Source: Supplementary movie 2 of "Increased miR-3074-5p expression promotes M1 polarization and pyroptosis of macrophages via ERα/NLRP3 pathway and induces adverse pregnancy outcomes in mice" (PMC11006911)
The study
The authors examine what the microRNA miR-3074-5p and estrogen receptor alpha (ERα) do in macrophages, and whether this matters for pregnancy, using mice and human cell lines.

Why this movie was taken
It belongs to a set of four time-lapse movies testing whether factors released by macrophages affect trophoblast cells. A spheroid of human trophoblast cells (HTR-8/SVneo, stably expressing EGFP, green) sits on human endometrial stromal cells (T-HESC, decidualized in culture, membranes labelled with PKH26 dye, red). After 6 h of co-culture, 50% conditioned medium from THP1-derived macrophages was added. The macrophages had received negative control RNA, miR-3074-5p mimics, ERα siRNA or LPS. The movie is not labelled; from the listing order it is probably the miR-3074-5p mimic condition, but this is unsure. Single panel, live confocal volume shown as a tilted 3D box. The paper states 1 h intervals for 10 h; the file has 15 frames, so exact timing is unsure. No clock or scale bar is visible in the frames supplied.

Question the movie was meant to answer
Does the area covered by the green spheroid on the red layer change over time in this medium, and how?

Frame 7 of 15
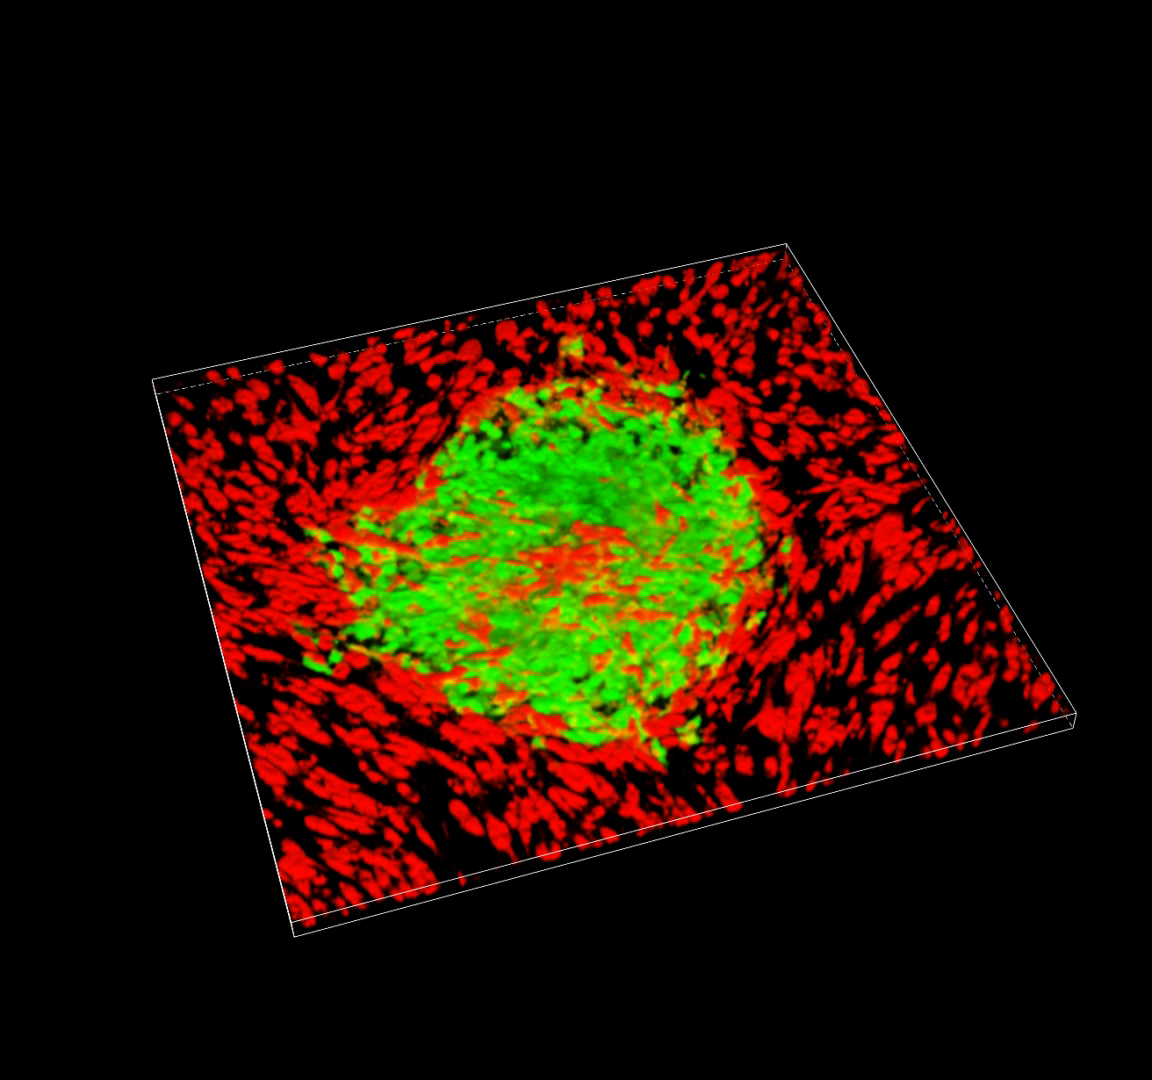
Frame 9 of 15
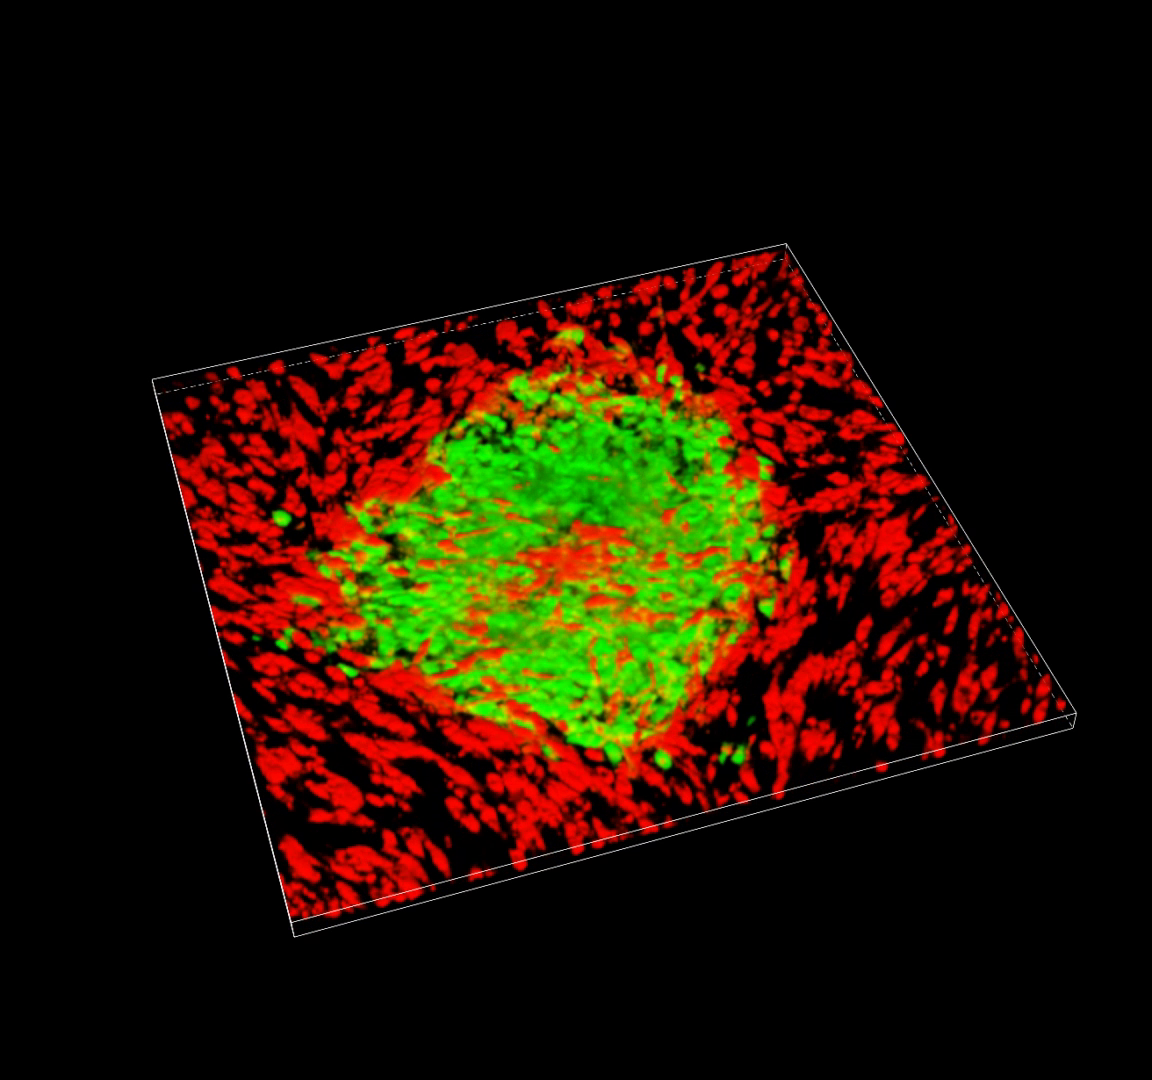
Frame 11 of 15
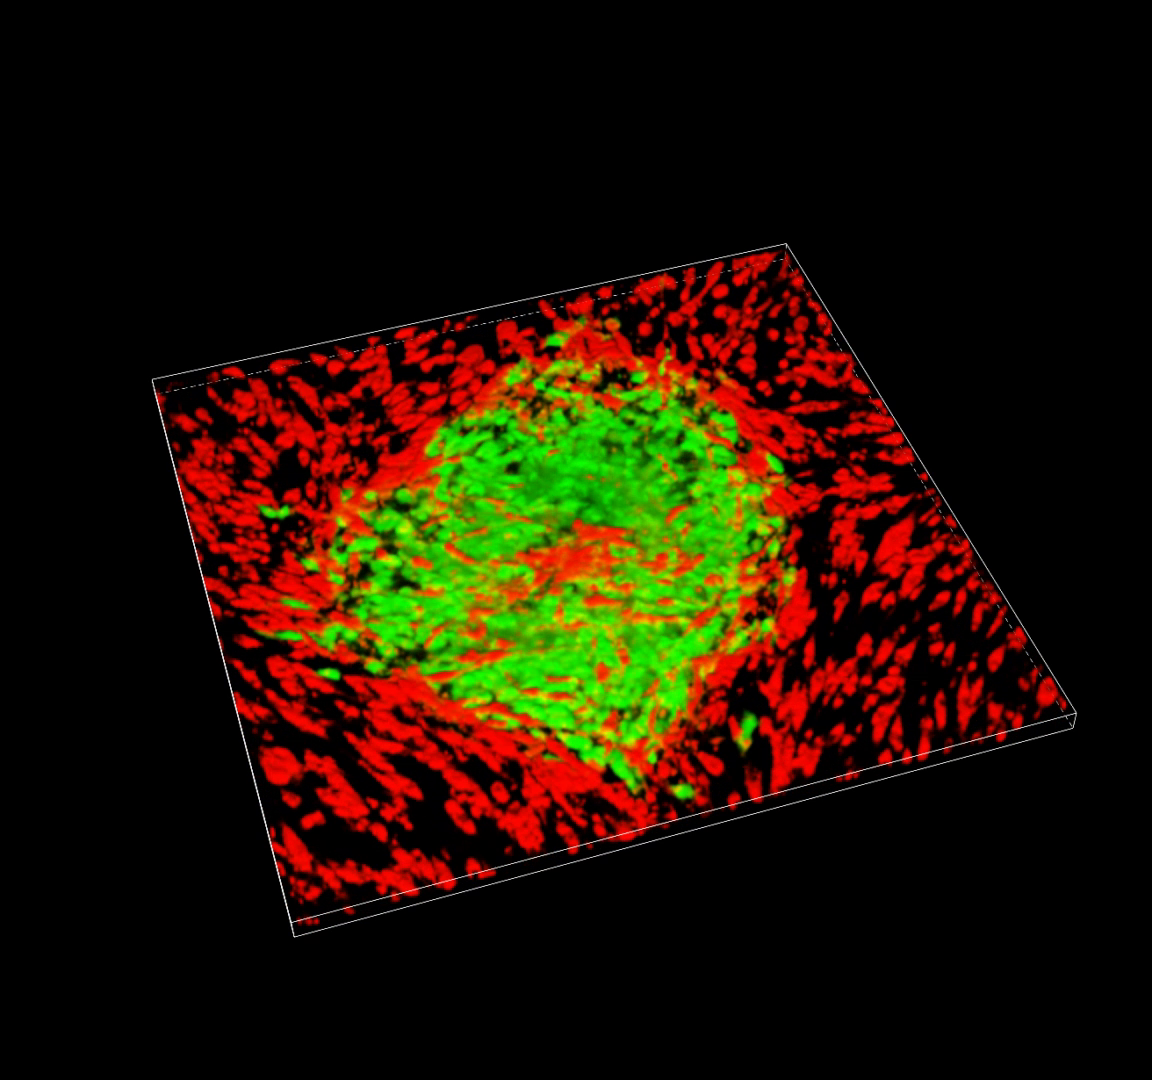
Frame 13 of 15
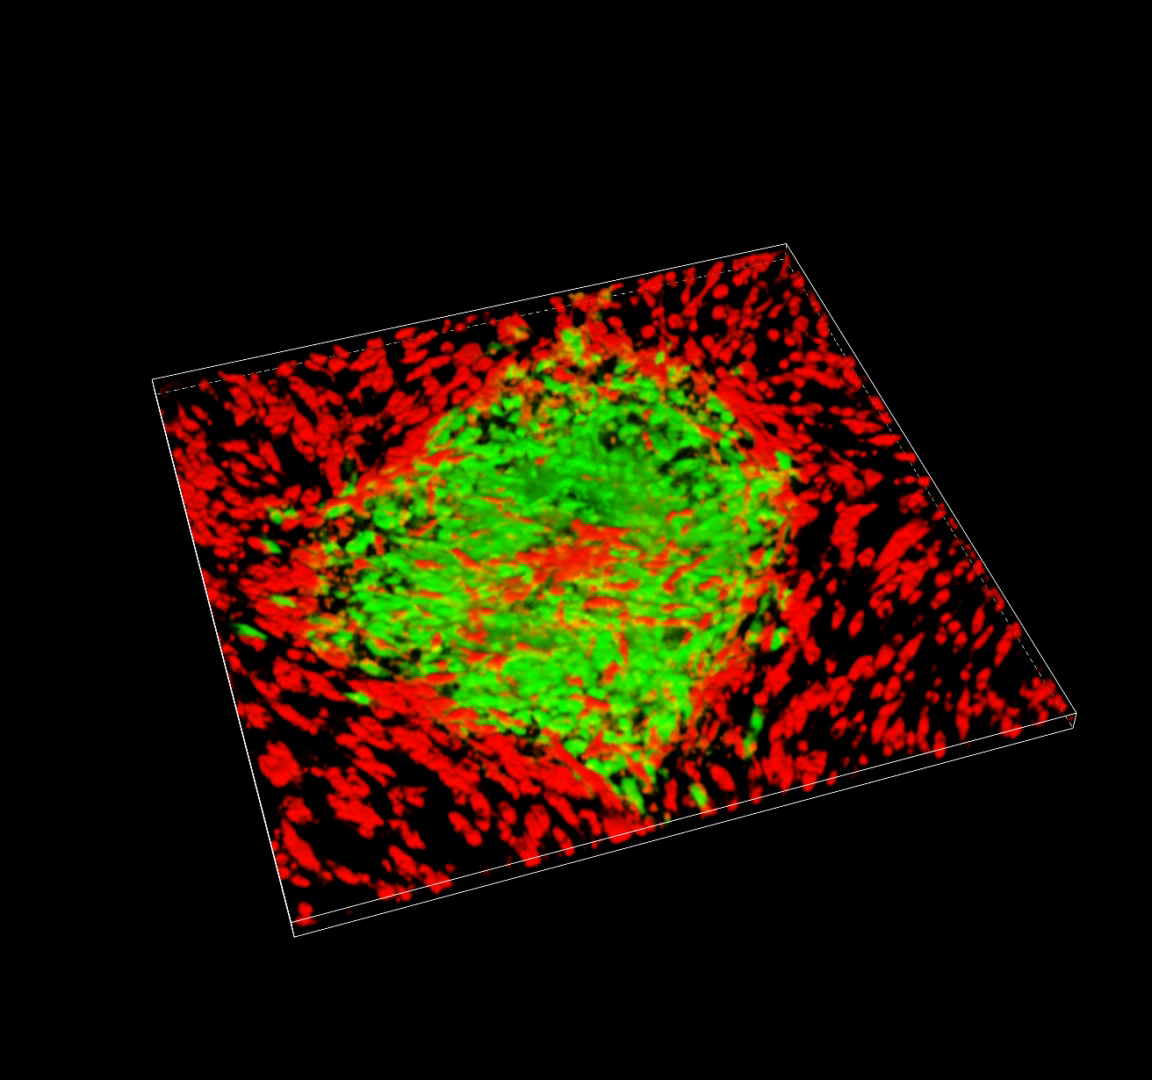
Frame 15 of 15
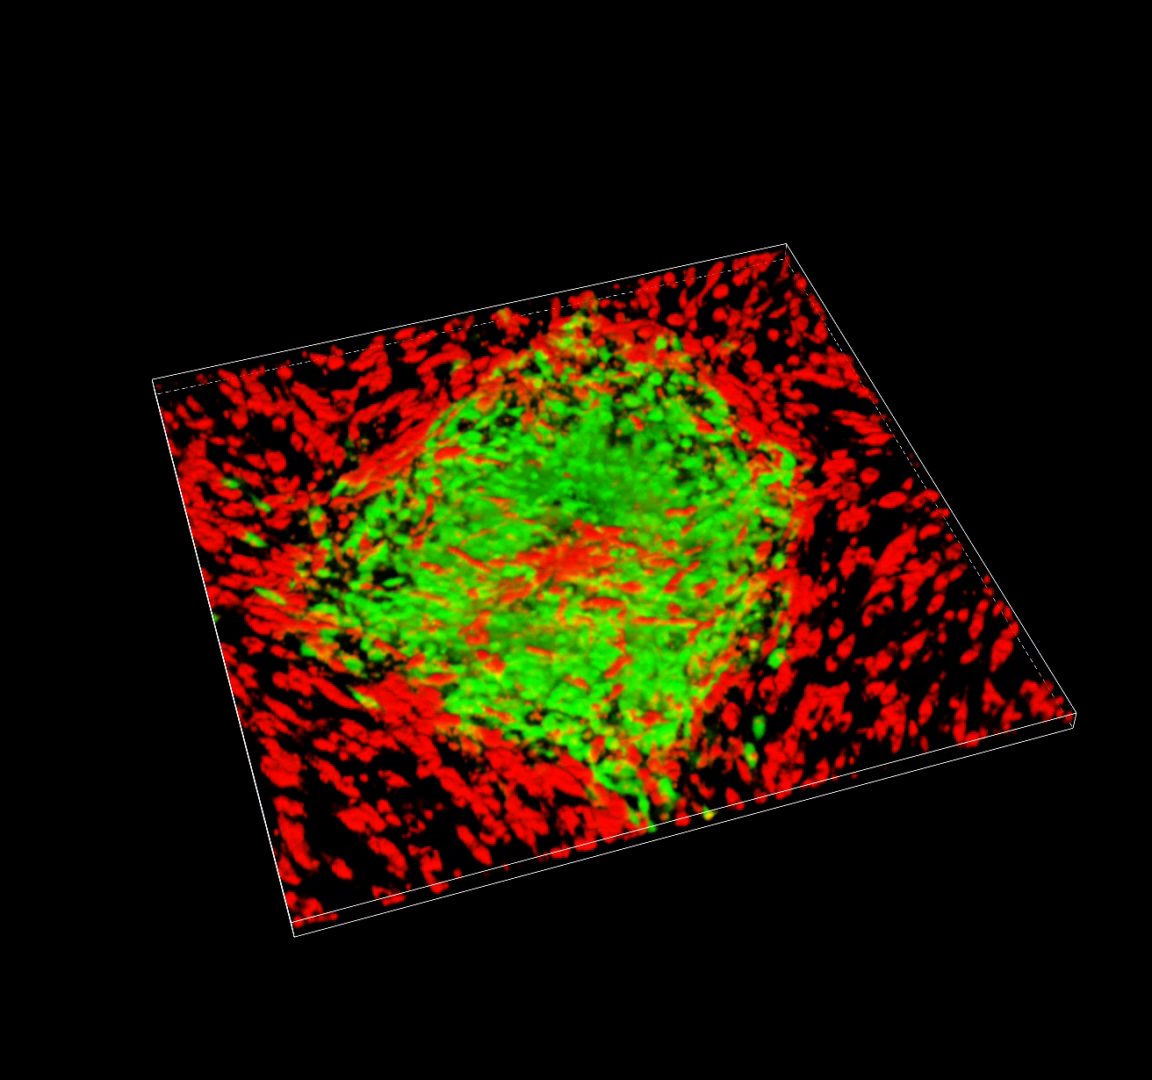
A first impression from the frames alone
Gaps in the trophoblast rim show little stroma beneath them, suggesting that trophoblasts replace stromal cells there instead of covering them. Seen: when trophoblasts separate near the left rim, many openings are dark, with only scattered small PKH26-positive bodies instead of a continuous stromal layer. A dark area inside the far-left rim is present from the first frames. PKH26-positive streaks persist in the patch's centre. Inference: if the trophoblasts were a sheet on an intact stroma, opening the sheet should expose stromal cells. Dark gaps fit stroma that has been moved aside, retracted or lost under the advancing rim, while some stroma stays trapped centrally. EGFP-covered area would then partly measure stromal clearance as well as trophoblast motility. Stromal cells spread too thin to see, dye loss or an existing hole are alternatives.

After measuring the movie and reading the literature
Spreading trophoblasts move uterine stromal cells outward
In four of four movies, uterine stromal cells just ahead of a spreading patch of placental cells moved outward on average, but the gaps in the patch's edge became clearly emptier of stroma than before in only 4 of 24 edge sectors, one of them the left edge that prompted this check.

Tests that could decide the claim are missing or went against it. There are no optical sections, stable stromal label, death marker or spheroid-free field. The testable prediction, that rim gaps are emptier than the stroma was before, fails in general: the dark share rose by at least 0.10 in only 4 of 24 rim sectors across four movies, and fell by as much in 11.

The first reader's site is one of the four. At the left rim, open pixels at frame 15 are 54% dark, but were 14% dark at frame 1, at every threshold tried. That zone first packs with stroma (1-4% dark, frames 5-10), then darkens from frame 11, after green cells have arrived. So the gaps are not older holes, though they begin later than stated; a separate upper-left dark spot is old. Even 54% lies inside the range for the same mask laid on uncovered stroma, which is an open lattice about half dark. The small red bodies are visible, strikingly in movie 4, but their median size at the left did not change.

Motion is the firmer result. Stroma 20-70 px ahead of the rim moves outward in 4 of 4 movies and 21 of 24 sectors, beyond what a motionless texture gives behind the same growing green mask. The left sector is the fastest in this movie. Three sectors show no outward flow. Stroma moves slower than the front, so some is overrun, and red cells remain in the centre. Flow does not predict a dark floor: the 240-300 degree sector flows almost as fast yet becomes redder. Far-field drift also differs between movies, so part may be general monolayer movement.

What is seen is outward movement, packing and local darkening. What is untested is whether stroma is pushed or retreats, whether dark floor lacks cells, and whether fragments mean death. Replacement instead of covering is plausible at the left rim and in parts of movie 4, and not supported for the rim as a whole.

The source paper reports only green area in the passages read; Fig. 5B shows the packing without comment, and supplement 1 has nothing on it. HTR8 invading fibroblast monolayers against stromal resistance is known, as are dependence of outgrowth on stromal motility and mesothelial clearance by spheroids. This is a new case of a known kind. Movies are unlabelled single examples, so no treatment claim is made.

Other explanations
(1) Ordinary open stromal lattice seen through gaps. For: far stroma 51% dark, left value within mask-matched range, most sectors not darker. Against: left pixels were 86% red before. Likely for most of the rim (75%), left rim 20%.
(2) Stromal death or fragmentation under the rim. For: small red bodies at left and strikingly in movie 4. Against: no marker; size change is inconsistent; dye vesicles look the same. 30% as contributor.
(3) Dye loss or cells too thin to render. For: membrane dye, thresholded display. Against: 3x red gain shows no sheet in the left holes; far red does not dim (170, 178, 181), though local loss is untested. 20%.
(4) Older hole: true of the dark upper-left spot present at f1, false for the late left gaps. 3%.
(5) Tilted-view occlusion or green opacity: left result survives 1-4 px erosion, but no z sections. 10%.
(6) Active stromal retreat or general monolayer flow instead of pushing: not separable here. 45%.

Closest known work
Nearest: PMC12373941 (opened by passages): HTR8 invades endometrial fibroblast monolayers in deep forks and decidualization raises stromal resistance. Same cell line and idea; differs in patterned substrate and in measuring invasion extent; stromal flow and gap floors not in the passages read.
PMC3549986 (opened by passages): reports from earlier work that stromal motility is mandatory for blastocyst invasion and stromal RhoA silencing enhances outgrowth; those originals were not read (PMC2888964 unavailable).
PMC2858159 (opened by passages): argues decidual cells encapsulate embryos, i.e. movement toward them.
PMC3405140 (opened by passages): stromal migration into a cell-free zone with a trophoblast spheroid.
PMC12110144 (opened by passages): spheroids push mesothelial cells away; same kind, other cells.
Left as new: a count of outward stromal flow against a mask null in this assay, and patchy, mostly non-general dark floor.

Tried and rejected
General 'gaps show no stroma': rejected by counts. Smaller red bodies as proof of fragmentation: dropped, medians unchanged at the left, and rim-versus-far sizes are confounded by green cutting bodies. Flow at 6-20 px: dropped, masking alone gives 1.2-1.9 px/frame. The earlier statement that stroma moves at 40-70% of front speed used that band and is withdrawn. TV-L1 flow gave no output. Checks were truncated; a check repeats all sectors. Sector flow without a sector null replaced by a check.

